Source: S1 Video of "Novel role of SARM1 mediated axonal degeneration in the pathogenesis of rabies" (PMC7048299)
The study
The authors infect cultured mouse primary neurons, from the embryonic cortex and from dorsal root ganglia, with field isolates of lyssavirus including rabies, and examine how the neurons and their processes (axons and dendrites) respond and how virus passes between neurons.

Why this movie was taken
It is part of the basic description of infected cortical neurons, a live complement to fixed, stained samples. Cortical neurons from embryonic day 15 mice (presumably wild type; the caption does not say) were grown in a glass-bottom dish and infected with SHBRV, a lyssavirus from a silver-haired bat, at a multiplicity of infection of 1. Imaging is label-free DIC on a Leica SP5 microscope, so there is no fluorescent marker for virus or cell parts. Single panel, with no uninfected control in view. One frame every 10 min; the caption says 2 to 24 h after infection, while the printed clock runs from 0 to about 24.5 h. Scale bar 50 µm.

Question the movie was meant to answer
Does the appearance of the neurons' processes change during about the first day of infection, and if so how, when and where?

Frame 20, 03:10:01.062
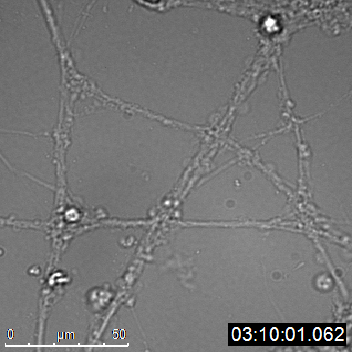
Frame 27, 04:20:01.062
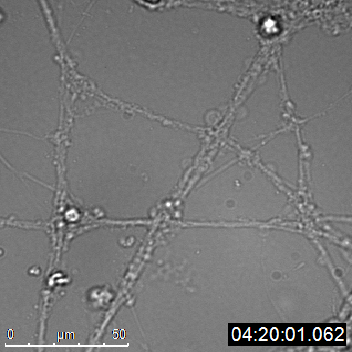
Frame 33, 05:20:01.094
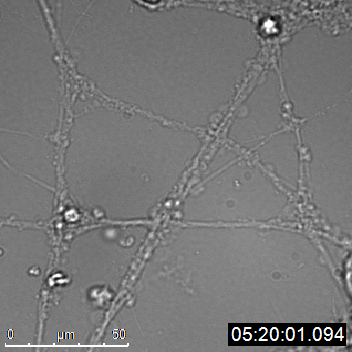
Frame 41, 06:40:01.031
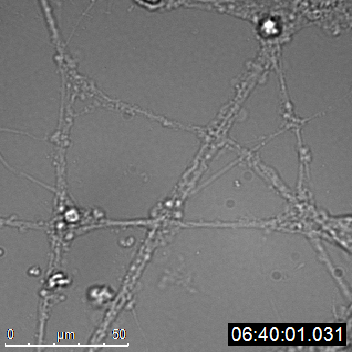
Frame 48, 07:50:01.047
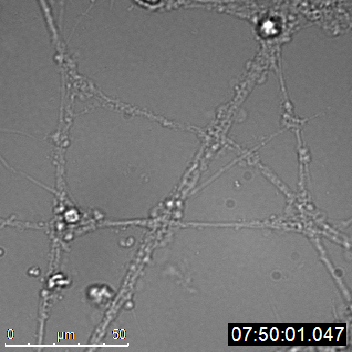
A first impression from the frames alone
Pale membrane spheres last for many hours. Seen: a low-contrast, thin-walled sphere beside the upper central fascicle stays near one place from about frame 20-26 to the end; another at the right-hand junction lasts from about frame 64. Known: actomyosin-driven blebs usually grow and retract within minutes, so a lifetime of many hours does not fit ordinary blebbing. Inference: they could be sealed giant vesicles stuck to the bundle, watery swollen varicosities, or membrane lacking the actin cortex needed to retract. The background does not mention them.

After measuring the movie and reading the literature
Pale bubbles on infected nerve fibres last hours
In one film of rabies-infected mouse nerve cells, two of three clear bubbles followed on the nerve-fibre bundles stayed in place for about 15 and 23 hours while the third drew back within about two hours of its peak, and the film cannot show whether the virus causes them.

Two things cannot be tested here: there is no uninfected movie and no label for virus, membrane or actin. What follows is about how long the bubbles last and not why they form.

Cells that bleb normally pull the bubble back within minutes (established knowledge). The first reader noticed bubbles on infected cortical neurites that did not go away. In this one movie I followed three; two of the three do last many hours.

Sphere A, on the right flank of the upper central bundle, is there from about frame 6-8 to 148, some 23 h. One rim test was positive in 143 of 143 frames; a stricter one in 129 of 141. It does not grow, and its edge sinks and recovers around frames 36-60, so replacement of one bubble by another there is not fully excluded. Sphere C, beside the right-hand junction, emerges near frame 50-56. Its edge was found in 85 of 97 frames, with most gaps at the faint start, and it moves outward throughout with no jump over 2 px. Radius goes from about 1.6 to 3.6 um. Sphere B, the most conspicuous one at frames 20-30, peaks at frame 28 and has withdrawn by about frame 40. The first report seems to have merged A and B.

In the only other movie, infected sensory axons, one ring is recognisable for roughly 12 h, but my score did not separate it from granular texture, so that repeat is weak.

The best reading is a bleb or spheroid on a stressed neurite that fails to retract. C's growth from the cable argues against drifting debris; for A a sealed vesicle remains possible. A viral cause is open, and A's presence within about an hour of the start makes it less certain (inference).

The paper reports swelling and blebbing and ties neurite loss to SARM1. All its figures that I opened are fixed samples and none gives a lifetime. The nearest paper describes axonal membrane blebs under chronic SARM1 activity that persist for the whole experiment. In zebrafish nerve most spheroids last 20 min but a few exceed 4 h; in sympathetic axons spheroids grow and then rupture.

So the observation stands for two of three spheres. New here are three single lifetimes and one growth curve in this infection. The phenomenon itself looks ordinary beside injury blebs. A mock-infected movie, or a membrane dye showing whether A and C are open to the neurite, would decide whether more is there.

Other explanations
1. Sealed giant vesicle or debris stuck to the bundle: 17%. For: round, smooth, stays put; debris drifts in this field; A does not grow. Against: C starts small at the cable and enlarges. Test (membrane dye bleaching) cannot be run here.
2. Same kind of bleb but caused only by culture or imaging stress: a rival about cause, left open; it cannot be ranked against viral cause without a mock movie. Fixed mock neurites look smooth, weak evidence because MAP2 or neurofilament stain may miss watery blebs.
3. Serial replacement at one site: about 10% for A, about 2% for C. For A, the edge fell and recovered around frames 36-60 and 10-min sampling could hide a swap; against, the images show a sphere throughout. For C, no step over 2 px.
4. Optical artefact or dust: about 1%. Fixed dark specks look different; C grows.
The first reader's premise, that long life is at odds with cycling actomyosin blebs, is fair, but does not make it unusual for injury blebs.

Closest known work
Nearest, PMC12150055 (opened by keyword passages): NMNAT2-null sensory axons with SARM1 restored develop prominent membrane blebs that persist for the rest of the experiment without fragmentation. Same: persistent axonal blebs, and the pathway the source paper implicates. Differs: sensory axons, genetic trigger, no virus, single blebs not followed in the passages. Left as new here: lifetimes of three single spheres, one growth curve, in a lyssavirus-infected cortical culture.
PMC11581001 (opened): single spheroid lifetimes in injured zebrafish nerve, median 20 min, 5.43% beyond 240 min; three fates including shrinking. Same: mixed fates and a long tail. Differs: in vivo, axotomy, shorter.
PMC7508847 (opened): calcium-rich spheroids grow after injury, then rupture; form without SARM1. No rupture of A or C was seen.
PMC8612704 (opened): swellings that burst. PMC8534012 (opened): 24 h movies of cortical axon swellings under hemin. PMC3758302 (opened): pathological versus physiological blebs. PMC7048299: source, opened.
Searches showed no lyssavirus paper with bleb lifetimes, judged from titles and openings.

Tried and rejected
First circle fit locked on to 1.5 px texture; not used. The tracker failed on B, so B rests on rim position. S2 ring score did not beat texture. Blank site (270,90) scored up to 10, probably nearby structure, and was dropped; another blank gave false rims in 18 of 97 frames. Claim that A grows: rejected (rho -0.01). A check returned nothing and was rerun as a check.

